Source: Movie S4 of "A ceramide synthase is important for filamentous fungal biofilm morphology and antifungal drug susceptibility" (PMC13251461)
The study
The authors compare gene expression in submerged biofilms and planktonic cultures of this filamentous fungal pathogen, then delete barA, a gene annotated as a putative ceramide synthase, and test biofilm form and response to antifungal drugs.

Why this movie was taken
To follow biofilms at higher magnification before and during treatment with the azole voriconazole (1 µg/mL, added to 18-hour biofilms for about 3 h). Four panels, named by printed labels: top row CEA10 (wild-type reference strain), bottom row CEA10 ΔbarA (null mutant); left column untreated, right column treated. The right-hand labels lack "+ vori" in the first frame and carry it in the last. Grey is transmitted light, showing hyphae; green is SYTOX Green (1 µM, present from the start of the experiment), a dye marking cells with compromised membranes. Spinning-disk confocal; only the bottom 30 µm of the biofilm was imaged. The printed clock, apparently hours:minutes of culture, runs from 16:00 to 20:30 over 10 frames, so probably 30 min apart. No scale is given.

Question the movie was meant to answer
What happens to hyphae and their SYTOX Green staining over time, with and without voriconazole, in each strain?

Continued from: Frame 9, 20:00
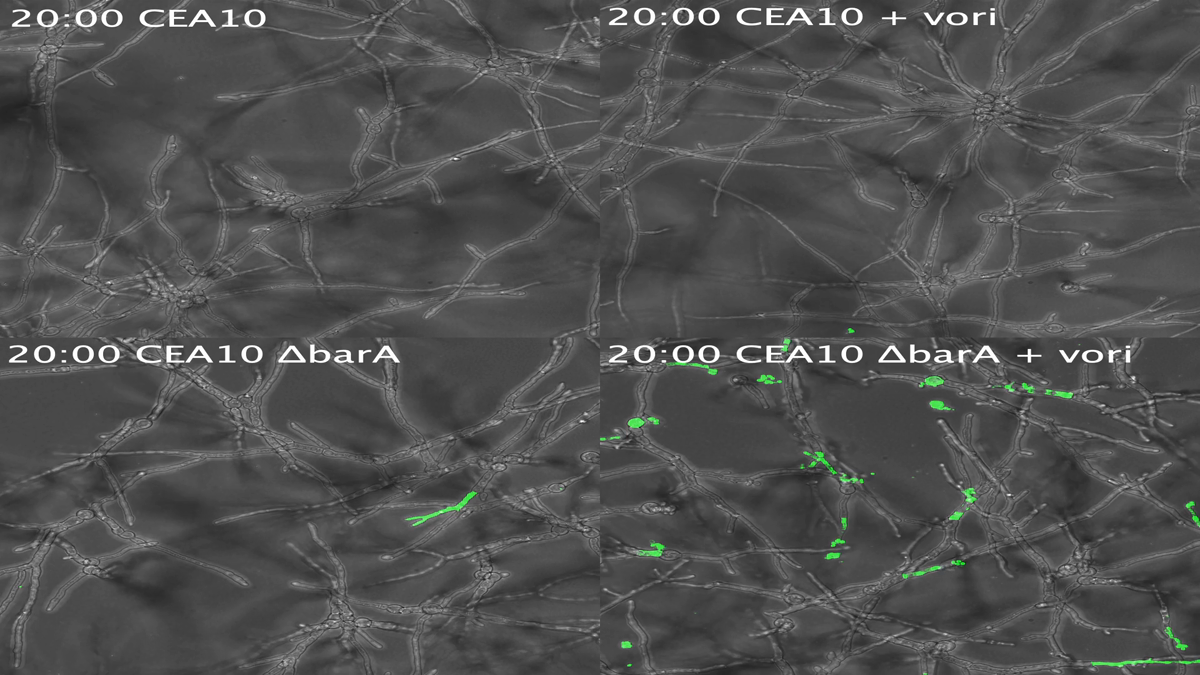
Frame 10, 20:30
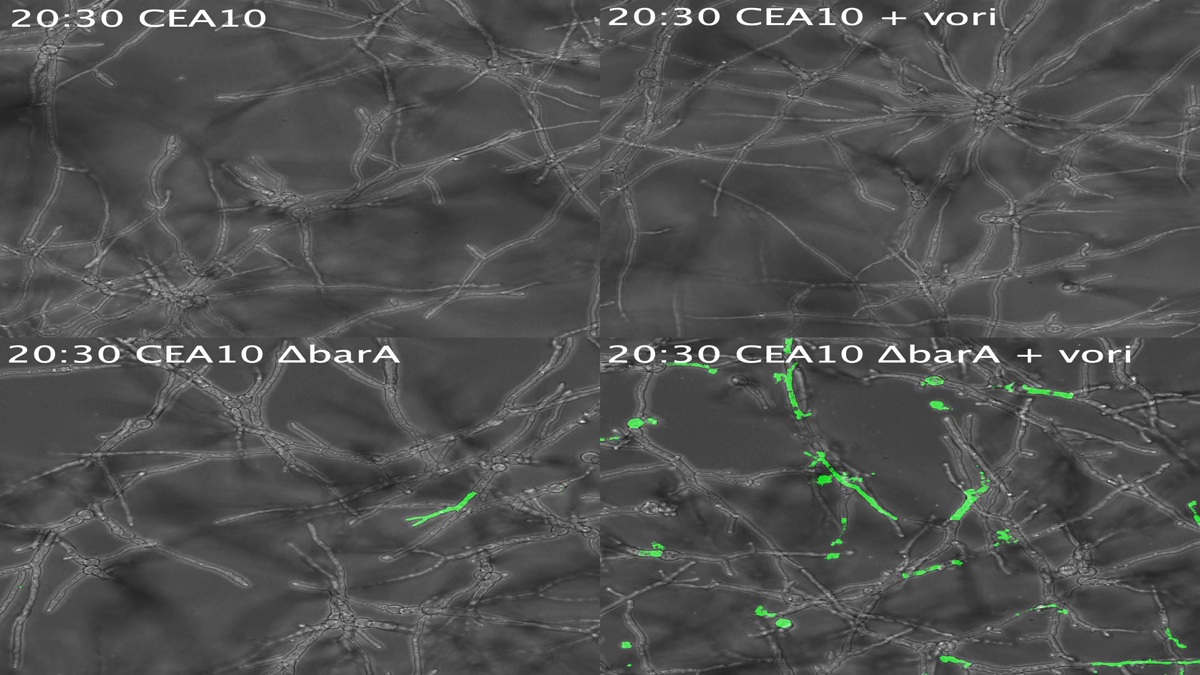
Membrane failure in the treated ΔbarA biofilm is now taking over whole stretches of hypha, and the stained area is about half as large again as at 20:00. SYTOX Green, patchy then, fills long runs of the upper filament, the base of the upright cluster and the path from the central junction nearly to a side tip. More nuclei and cytoplasm have probably become accessible as breached compartments break down, and neighbouring compartments may be failing too. A third swollen body, probably another germinated conidium, has filled with dye and has a clump outside it, repeating the pattern of the two that failed earlier. New signal along the vertical filament and near the lower edge shows that fresh failures continue, while a clump below the central junction looks like expelled contents. Upright tips near the dead base are unstained but no longer clearly advance, perhaps cut off from supply.

Treated wild type has lost its single speck, which lay in open medium away from any hypha and was probably a drifting particle; untreated ΔbarA keeps only its old fork and tiny specks. In these fields, extensive death occurs only where barA loss and voriconazole coincide. Unstained wild-type hyphae have kept their barrier but are not necessarily unaffected: treated tips stopped extending well before untreated ones did, although by now neither group moves much.

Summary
*A. fumigatus* hyphae extend by polarised delivery of membrane and wall material to their tips, and septa divide them into compartments. Wild-type hyphae were slender; ΔbarA hyphae were somewhat thicker, blunter and more closely branched, as expected if altered sphingolipids weaken tip focus. Both strains extended and excluded SYTOX Green at 16:00–16:30. One untreated ΔbarA fork lost its membrane barrier by 17:00, but death stayed behind a sharp edge, probably a plugged septum, until 20:30.

Treated wild-type tips almost stopped extending by 17:00–18:00 while many untreated wild-type tips still grew; treated ΔbarA tips kept advancing until about 19:00–19:30. In that treated mutant, membrane failure began at two sites by 18:30. A stained mass in open medium at 19:00 suggested expelled contents. By 19:30 branch junctions and hyphal stretches had failed across the field, by 20:00 two swollen bodies, probably germinated conidia, and by 20:30 a third and long runs of hypha. Voriconazole blocks Cyp51, so ergosterol falls and its substrate eburicol builds up; this sterol stress probably overwhelms cells already altered by barA loss, but no lipid was measured. Wild-type hyphae remained unstained with or without drug.

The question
Voriconazole was followed by widespread membrane failure only in ΔbarA. The 18:30, 19:30 and 20:30 frames show stained sites increasing and filling long hyphal runs, although unstained stretches remain. Untreated ΔbarA kept essentially one dead fork from 17:00, and treated wild type showed only a passing speck in open medium at 20:00. The companion movie of a second strain, AF293, agrees in kind: treated ΔbarA stains from 19:30 and spreads by 20:30, less extensively, while treated wild type does not.

The movie answers the staining question clearly for these fields, but the wider question partly. It shows one field per condition and only the bottom 30 µm. The "+ vori" label appears by 17:00, and all fields shift together just before it, so dosing probably fell between 16:30 and 17:00 on this clock rather than at the stated 18 hours. First staining would then follow after about 1.5–2 hours and the main wave after 2.5–3. In other work wild-type hyphae survived voriconazole at least 2.5–3 hours (PMC6078979), so wild-type death after the last frame is not excluded.

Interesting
1. Death is compartmental. The untreated fork kept its boundary for 3.5 hours, and treated hyphae failed at separated sites. Septal plugging is likely (fairly confident). Label septa and Woronin bodies, then compare SYTOX spread in mutants lacking plugs.

2. Some treated ΔbarA hyphae seem to expel their contents: stained masses lie beyond tips, beside hyphae and next to swollen bodies. Sudden expulsion of cytoplasm is a known form of azole death in this species (PMC6078979), so the wall may rupture as well as the membrane leaking (moderately confident, since no rupture was caught and the tip nearest the 19:00 mass stayed unstained). Image every few seconds with membrane and wall labels, and test whether sorbitol, as osmotic support, reduces the masses.

3. Growth arrest and death come apart. Treated wild type nearly stops growing early yet keeps its membrane, whereas treated ΔbarA grows on and then dies. Perhaps the mutant fails to enter a protective arrest, or growing tips are more fragile (contrast moderately sure, cause a guess; AF293 treated wild type arrests less clearly). Untreated wild-type tips also slow by about 18:30–19:00, possibly from low oxygen or nutrient loss, so only the earlier window is informative. Track many tips in three dimensions from before dosing, with and without drug.

